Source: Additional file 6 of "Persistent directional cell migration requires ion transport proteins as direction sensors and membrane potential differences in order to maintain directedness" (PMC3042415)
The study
The authors expose two osteoblast-type cells, human SaOS-2 osteosarcoma cells (which migrate toward the anode) and rat calvarial osteoblasts (toward the cathode), to a direct-current electric field. They study ion transporters, intracellular pH and membrane potential during the directed migration.

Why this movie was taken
To follow a membrane-potential dye in SaOS-2 cells after 5 h at 0.5 V/mm; no inhibitor is mentioned. Single-channel inverted fluorescence microscopy, greyscale, one panel, 40x objective. The dye is DiBAC4(3), 0.5 µM in HBSS, an anionic dye that enters cells more readily where the membrane is depolarized; brighter means more dye. Signal can also depend on cell shape and thickness. The caption gives one image every 35 s for 20 min, but the file has 186 frames, more than this implies, so frame timing is uncertain. No clock or field direction is visible in the two frames checked. Scale bar 50 µm.

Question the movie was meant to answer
How does dye signal change over time in each cell, and does it differ between parts of the cell?

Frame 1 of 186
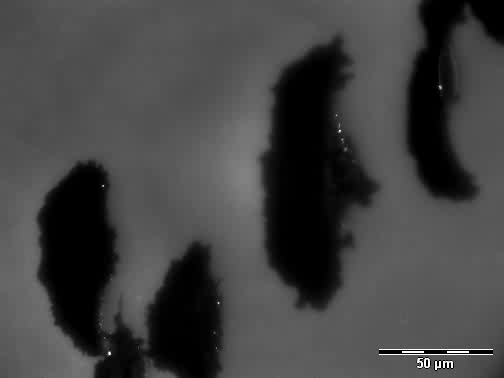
These SaOS-2 osteosarcoma cells have spent 5 h in a direct-current field that, in the study, draws this cell type toward the anode. Each cell holds a negative interior through K⁺ gradients, K⁺ channels and the Na⁺/K⁺ pump. An external field should superimpose a small asymmetry, hyperpolarizing the anode-facing membrane and depolarizing the cathode-facing one. DiBAC4(3), being an anion, is kept out by a negative interior; when the membrane depolarizes it enters and brightens by binding lipid and protein. The movie asks whether cells gain dye, and whether one side differs from the other.

At this moment the cells hold very little dye: their bodies are darker than their surroundings, which fits polarized membranes but equally fits loading that has barely begun. Such thin cells displace little medium, so they probably also mask dye adsorbed to the substrate. No gradient can be read inside them yet.

The cells do show morphological polarity. Most are elongated roughly parallel to one another, as field-exposed cells often align perpendicular to the field. Several carry bright specks along the same flank, and the large central cell extends ragged, less dark processes there. These may be dye-binding membrane remnants or retraction fibres at a trailing edge, but one frame cannot establish direction.

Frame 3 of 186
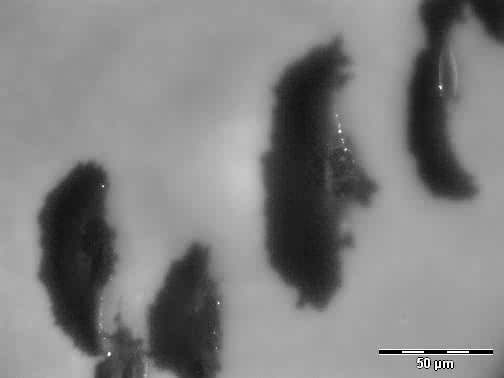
The cells show their first measurable dye signal, but this is not yet evidence of depolarization. The cell-free surroundings brighten steeply over the same two steps, so dye is probably still arriving and coating the substrate, or the exposure or display is changing. Every cell remains much darker than its surroundings, as expected if polarized membranes exclude the anion or if uptake lags behind dye supply.

Within this general rise, the cells differ. The small cell squeezed between two neighbours and the process on the central cell's flank are the lightest, and the lower cell is slightly lighter than the large central body. The flank process also shows fine granules and a thin bright line where it meets the body, probably dye binding to folded or overlapping membrane. Thinness could explain these differences as well as local potential could. No cell outline moves, and no consistent side-to-side gradient is visible across the cell bodies, so a field-imposed asymmetry remains unshown.

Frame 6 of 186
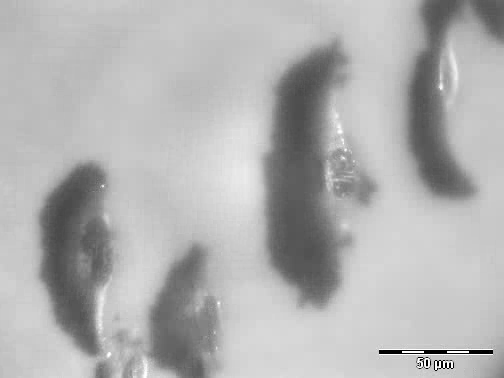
The cells are now taking up or binding dye all over, but fastest in a compact region on the same flank of each cell. There the left-hand cell's strip and the edges of the central and right-hand cells' flank structures rise from specks and faint lines to match or exceed the background. The broad dark areas gain more slowly, yet their rise holds a steady pace while that of the cell-free surroundings has slowed to about half of it. Dye in the medium or an exposure change therefore cannot explain all of their gain, and some dye is probably entering or coating the cells there too.

The emerging anatomy revises my earlier reading: the central cell's "flank process" is probably its thick cell body, and the broad dark area is probably a flat lamella shielding the substrate from dye. The left-hand cell's darker oval beside lighter cytoplasm may be its nucleus, poor in dye-binding membrane. The central cell's granular, striated patch is likewise a darker oval framed by brighter cytoplasm, so it may be a nucleus with folds or vesicles over it.

The cells thus resemble crescent-shaped migrators with bodies at the rear, but none has visibly advanced. Rear depolarization would fit this asymmetry, yet greater thickness and membrane content there would produce it too.

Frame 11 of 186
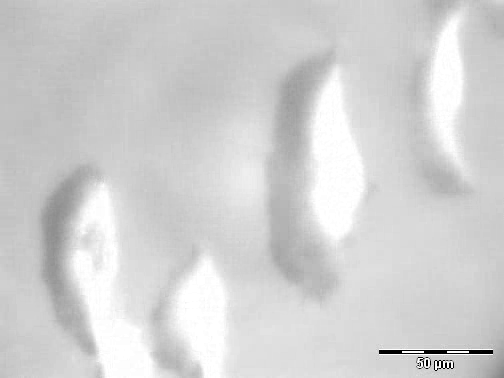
The cells are now taking up DiBAC4(3) in earnest: their compact bodies go from specks to saturated signal while the surroundings brighten only slightly, so a change in dye supply or exposure cannot explain the rise. In the central cell, the cytoplasm along the lamella border and toward one tip saturates first, and the granular, striated oval follows a frame or two later. All of these regions have been brightening together since the start and differ mainly in pace, so this order is not an inward-moving wave of dye. The left-hand cell lags, and its oval stays dimmer than the cytoplasm around it, supporting a nucleus with little dye-binding membrane.

The broad flat areas also lighten more than the surroundings, consistent with dye entering thin lamellae, but remain darkest toward the edge opposite the body. The anion probably accumulates through binding to intracellular membranes and protein, so the thick body would outshine the lamella even at uniform potential. Depolarization could speed entry, but ordinary loading toward equilibrium would look similar. Saturation now hides gradients within most bodies, and no cell visibly advances.

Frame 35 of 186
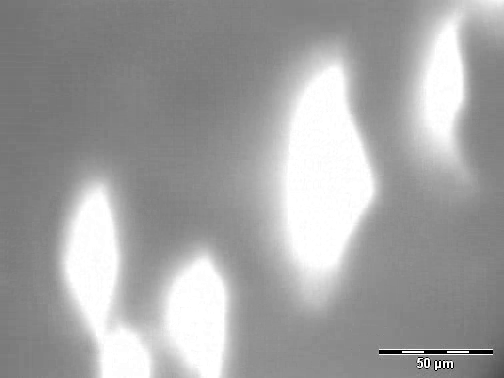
The cells complete a first wave of dye loading, now including their thin lamellae. The dark crescents overtake the surroundings between about frames 12 and 17, and around frame 23 most of the central cell is saturated. The crescents did not start late: they have brightened steadily since the first frames, at roughly half to two-thirds of the body's pace. This fits flat cytoplasm with less dye-binding membrane in the light path, loading alongside the thick body rather than after it. Depolarization or continued equilibration could both drive this entry.

The signal peaks at about frames 19-25 wherever saturation does not hide it, then falls, first where cells are thin: the left-hand and right-hand cells' saturated areas narrow from the lamella side, and the right-hand cell's tail fades, while the body-side flanks stay largely in place. The central cell keeps the largest bright area. Repolarization could expel dye, but the cell-free surroundings have been dimming since about frame 10, so bleaching, dye depletion or an exposure change probably contributes. The shrinking bright areas therefore need not mean retraction, and saturation still hides any voltage gradient within the bodies.

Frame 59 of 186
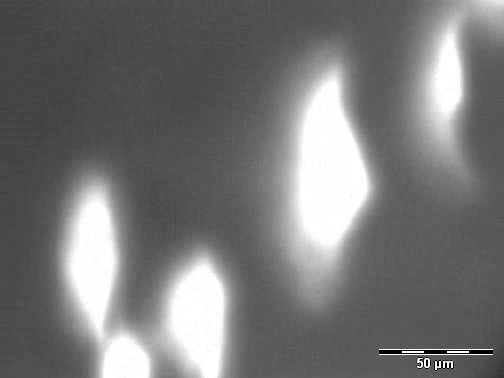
The cells keep most of their DiBAC4(3) while dye signal outside them falls steadily, so this interval gives little reason to infer repolarization. The central cell's lower tip and the right-hand cell's tail dim by about a quarter, but almost exactly as much as the surroundings beside them, so they stand out about as clearly as before. Most of their apparent loss is therefore probably the shared background decline, through bleaching, depletion of free dye or a display change.

The saturated area contracts in every cell, but unevenly. The right-hand cell's falls by more than half, to a strip in its body; the central cell's falls by over a third, along the lamella side and lower tip; the left-hand and lower cells' shrink by only about a fifth. Thick bodies, with more dye-binding membrane and protein, would stay saturated longest, although different membrane potentials could contribute. The faint tips remain in place, so the cells have not retracted. The persistent body-to-lamella gradient fits thickness as well as local depolarization, and saturation still conceals the bodies' interiors.

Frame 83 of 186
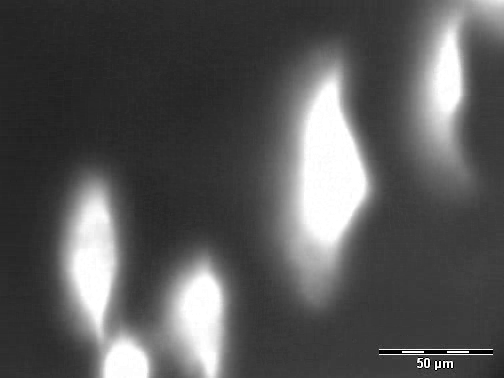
The cells now diverge in dye signal: the left-hand and lower cells fall out of saturation, while the central cell's body stays saturated and thins only slightly along its lamella side. In the left-hand cell the upper half dims gradually from about frame 75, exposing mottled cytoplasm, while the end nearest its neighbour stays brightest. The dimmer patch may be the dye-poor nucleus re-emerging, so it is not good evidence for a voltage gradient along the cell. The lower cell dims at its margins and tapering end.

The central cell's lower tip and the right-hand cell's tail nearly hold their signal as the surroundings darken further, so bleaching or an exposure change acting equally everywhere fits poorly. Probably free or substrate-bound dye is disappearing while membrane-bound dye is retained. Modest repolarization in the left-hand and lower cells could expel dye, but lower initial loading would also let them drop below saturation first. No cell visibly advances or retracts.

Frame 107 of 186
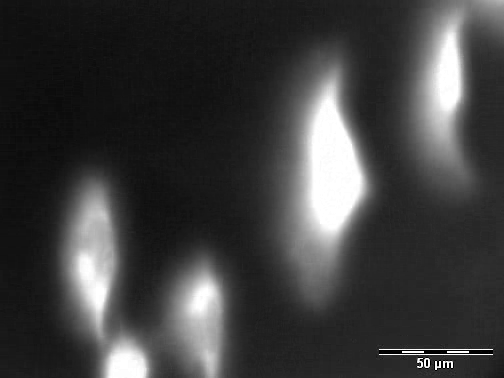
The left-hand and lower cells keep losing DiBAC4(3) signal, and the left-hand cell now shows where the remaining dye sits. Its dim oval sharpens, supporting a dye-poor nucleus, while signal persists in a compact patch beside it and along the tapering end. That patch is probably thick perinuclear cytoplasm rich in endomembranes such as ER or Golgi; mitochondria are less likely, since their negative interior should exclude this anion. The bright end noted at frame 83 therefore looks more like internal anatomy than a voltage gradient. The patch lies on the nucleus's lamella-facing side. The central cell's body is still saturated, so whether its maximum lies on the same side cannot yet be read, although its outermost flank is already slipping below saturation.

The central cell drops out of saturation at both ends and along its lamella side, while the right-hand cell's strip and tail change little. This uneven loss could reflect cell-specific repolarization and dye efflux, but bleaching and unequal starting loads remain possible. No cell visibly migrates.

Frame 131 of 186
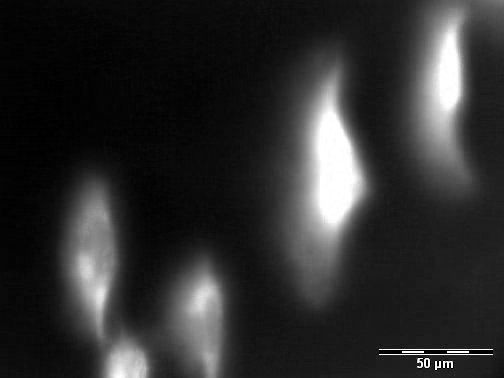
The SaOS-2 cells go on losing DiBAC4(3) signal slowly and smoothly, but at different rates. The small cell between the left-hand and lower cells now drops out of saturation and shows mottled cytoplasm. In the left-hand cell, the perinuclear patch and tapering end dim along with the rest of the cell while keeping their places, as expected if one dye pool drains from fixed, membrane-rich anatomy rather than a voltage gradient shifting along the cell. The central cell's saturated body loses about a third of its area, receding from both ends, most at its upper one, and from both flanks.

The right-hand cell barely changes: its unsaturated tail loses less than a tenth, no more than the surroundings beside it, while the left-hand cell loses about a quarter. Clipping cannot hide a loss in the tail, so the difference between cells is probably real. Repolarization and dye efflux in the left-hand group would fit, with the right-hand cell staying relatively depolarized. However, the cell-free surroundings have also faded more on the left-hand group's side, so uneven illumination and bleaching, or local dye supply, could explain it as well. No cell visibly migrates.

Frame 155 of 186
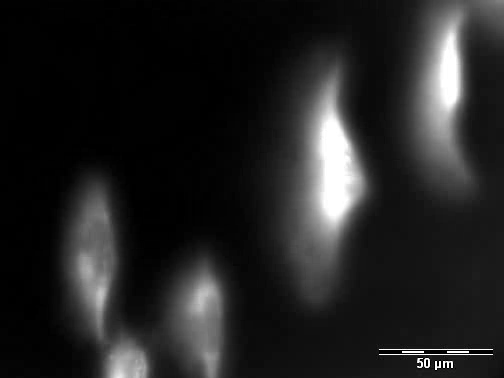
The SaOS-2 cells keep losing DiBAC4(3) signal gradually, and the central cell's flank opposite its lamella has now faded enough to show its interior. From about frame 143, granules and short striations reappear there while a core nearer the lamella stays saturated. This is the same oval region that stayed darker than its surroundings at frame 6 and saturated last, around frame 10. The left-hand and lower cells keep a similar dim compartment in the same part of the body, so it is probably the nucleus, with folds or vesicles above it, rather than a special rear structure. The brightest cytoplasm then lies on the nucleus's lamella-facing side, as in the left-hand cell. This weakens the idea of a strongly depolarized rear edge, though dye mixing within the cytoplasm would blur any local voltage difference.

The left-hand group loses roughly another sixth to a quarter with its internal pattern unchanged. The right-hand cell's strip narrows a little, and its tail loses about a tenth, close to the drop in its surroundings. Slow repolarization could drive the left-hand group's loss, but bleaching remains plausible, and the background is darker around that group, so unequal illumination may exaggerate differences between cells. No cell visibly migrates.

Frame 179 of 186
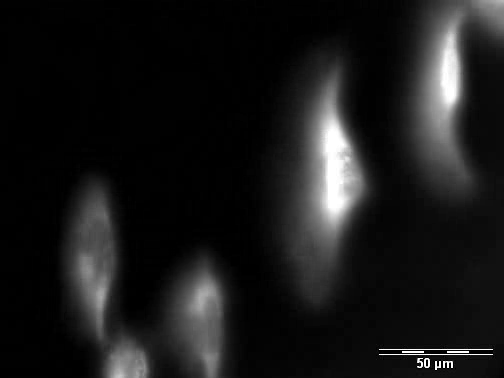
The SaOS-2 cells continue their slow loss of DiBAC4(3) signal, and the right-hand cell now visibly joins in: its saturated strip shrinks to about a third of its area and begins to show texture, while its tail loses about a sixth. The surroundings beside it fall by nearly as much, however, so this cell probably still holds most of its dye. The left-hand group loses a similar fraction or more although its surroundings are already too dark to contribute. The contrast seen at frame 131 therefore persists, but it may still reflect uneven bleaching or starting load as much as membrane potential.

In the central cell, the granular oval opens further and the saturated core halves, to a band about 4 µm wide along the lamella border. This border saturated early, before frame 11, and now stays brightest, as expected if thick perinuclear cytoplasm rich in membrane binds the most dye. Steady local depolarization could also favour it, but dye diffusing through the cytoplasm should blur such a difference.

The left-hand group's internal pattern is unchanged. Bleaching or falling free dye explains the general decline at least as well as repolarization. No cell visibly migrates.

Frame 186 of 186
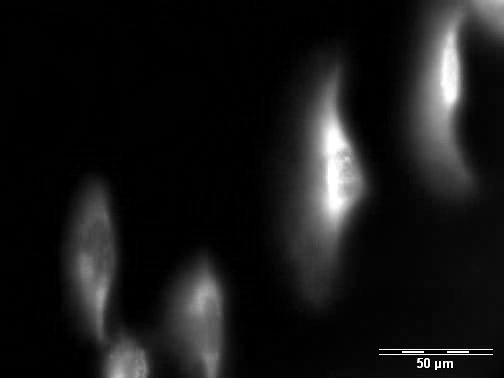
Most of the SaOS-2 cells barely change over these last seven frames. The central cell continues its loss of DiBAC4(3) most clearly: its saturated core thins to about 2 µm, its granular oval shows a little more texture and its lamella and lower tip fade by about a seventh, while the other cells lose only a few percent over most of their area and keep their internal pattern. No late wave of dye entry appears, so nothing here suggests renewed depolarization.

Over the whole movie, every cell gains dye quickly, reaches a maximum, then loses signal slowly at its own rate, the right-hand cell's tail hardly faster than its surroundings. The rise fits depolarization or simple loading, and the decline fits repolarization or bleaching and falling free dye; without an unexposed control or a calibration, this movie cannot separate them. Signal does differ within cells: it is strongest in the thick cytoplasm beside the lamella and weak in the lamella and the probable nucleus. That map follows anatomy and stays fixed, so it does not by itself show a field-imposed voltage gradient. No cell visibly migrates, so front and rear remain inferred from shape.

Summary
SaOS-2 cells keep a negative interior through K⁺ gradients, K⁺ channels and the Na⁺/K⁺ pump. This opposes entry of anionic DiBAC4(3), which brightens on binding membrane and protein; depolarization lets more in. Frame numbers are used because real timing is uncertain.

At frame 1 the cells are dark shapes against brighter surroundings, holding little dye and probably masking dye on the substrate; this dye is known to stick strongly to glass (PMC4829611). Bodies and lamellae then brighten together, the bodies about one and a half to two times faster. By frame 11 much of the bodies is saturated, while the lamellae overtake the surroundings only at about frames 12–17. After about frames 19–25 the bright areas narrow back toward the bodies; the surroundings have darkened since about frame 10. By frame 83 the left-hand and lower cells leave saturation; by frame 131 their internal structure shows. The central cell loses signal later, and its granular oval reappears from about frame 143. The right-hand cell fades least.

Loading through depolarization or simple equilibration could explain the rise; repolarization, bleaching or falling free dye could explain the decline. In the companion recording of rat calvarial cells, the cell keeps its dye signal to the end and the surroundings fade only by about a fifth, against more than nine-tenths here. So the decline is not inherent to the dye, although cell type and imaging settings may differ. Cell outlines stay in place, so no migration is visible.

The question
The movie answers this partly. Every cell gains dye rapidly (frames 1–11), reaches a maximum around frames 19–25 where saturation does not hide it, then loses signal slowly at its own rate (frames 83, 131 and 186). Signal clearly differs within cells: bodies load faster than lamellae (frame 11) and stay brighter through frame 186. All parts begin to load together, with no visible wave from one side to the other. In the left-hand cell, the probable nucleus is dim beside brighter cytoplasm (frames 131 and 186), and the central and lower cells show the same arrangement.

Whether these differences report membrane potential is not answered. They follow apparent thickness and membrane content, saturation hides the bodies for much of the movie, and there is no visible field direction, unexposed control or calibration.

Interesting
1. The cells share an orientation, with lamellae on one flank and bodies on the other (frames 1 and 11). In other work, SaOS-2 cells after 5 h at this field strength elongate perpendicular to the field and protrude toward the anode (PMC2702840), so the lamellae here probably face the anode. The shared pattern is clear; its cause in this movie is uncertain. Reversing the field while tracking lamellae and nuclei, with unexposed controls, would test this.

2. Neighbouring cells retain dye differently: the left-hand and lower cells fade well before the central cell's body, and the right-hand cell's tail loses hardly more than its surroundings (frames 83–186). The cell-free surroundings also fade faster on the left-hand group's side, so uneven illumination, bleaching or dye supply is a strong candidate beside membrane potential and dye-binding capacity. I am fairly sure of the difference, not its cause. Flat-field correction, a volume dye and high-K⁺ or gramicidin calibration in the same cells would separate these.

3. The central cell has an oval, about 8 by 23 µm, with granules and striations; it is dimmer than its surroundings at frame 6, hidden by saturation at frame 11 and visible again by frame 186. It resembles the dim compartments of the left-hand and lower cells, so it is probably the nucleus, with membrane folds or vesicles over it; this remains a guess. If so, these nuclei sit toward the flank away from the lamella, with the brightest, probably endomembrane-rich, cytoplasm on the lamella-facing side. A DNA stain with ER, Golgi and plasma-membrane markers and confocal sectioning would settle it.

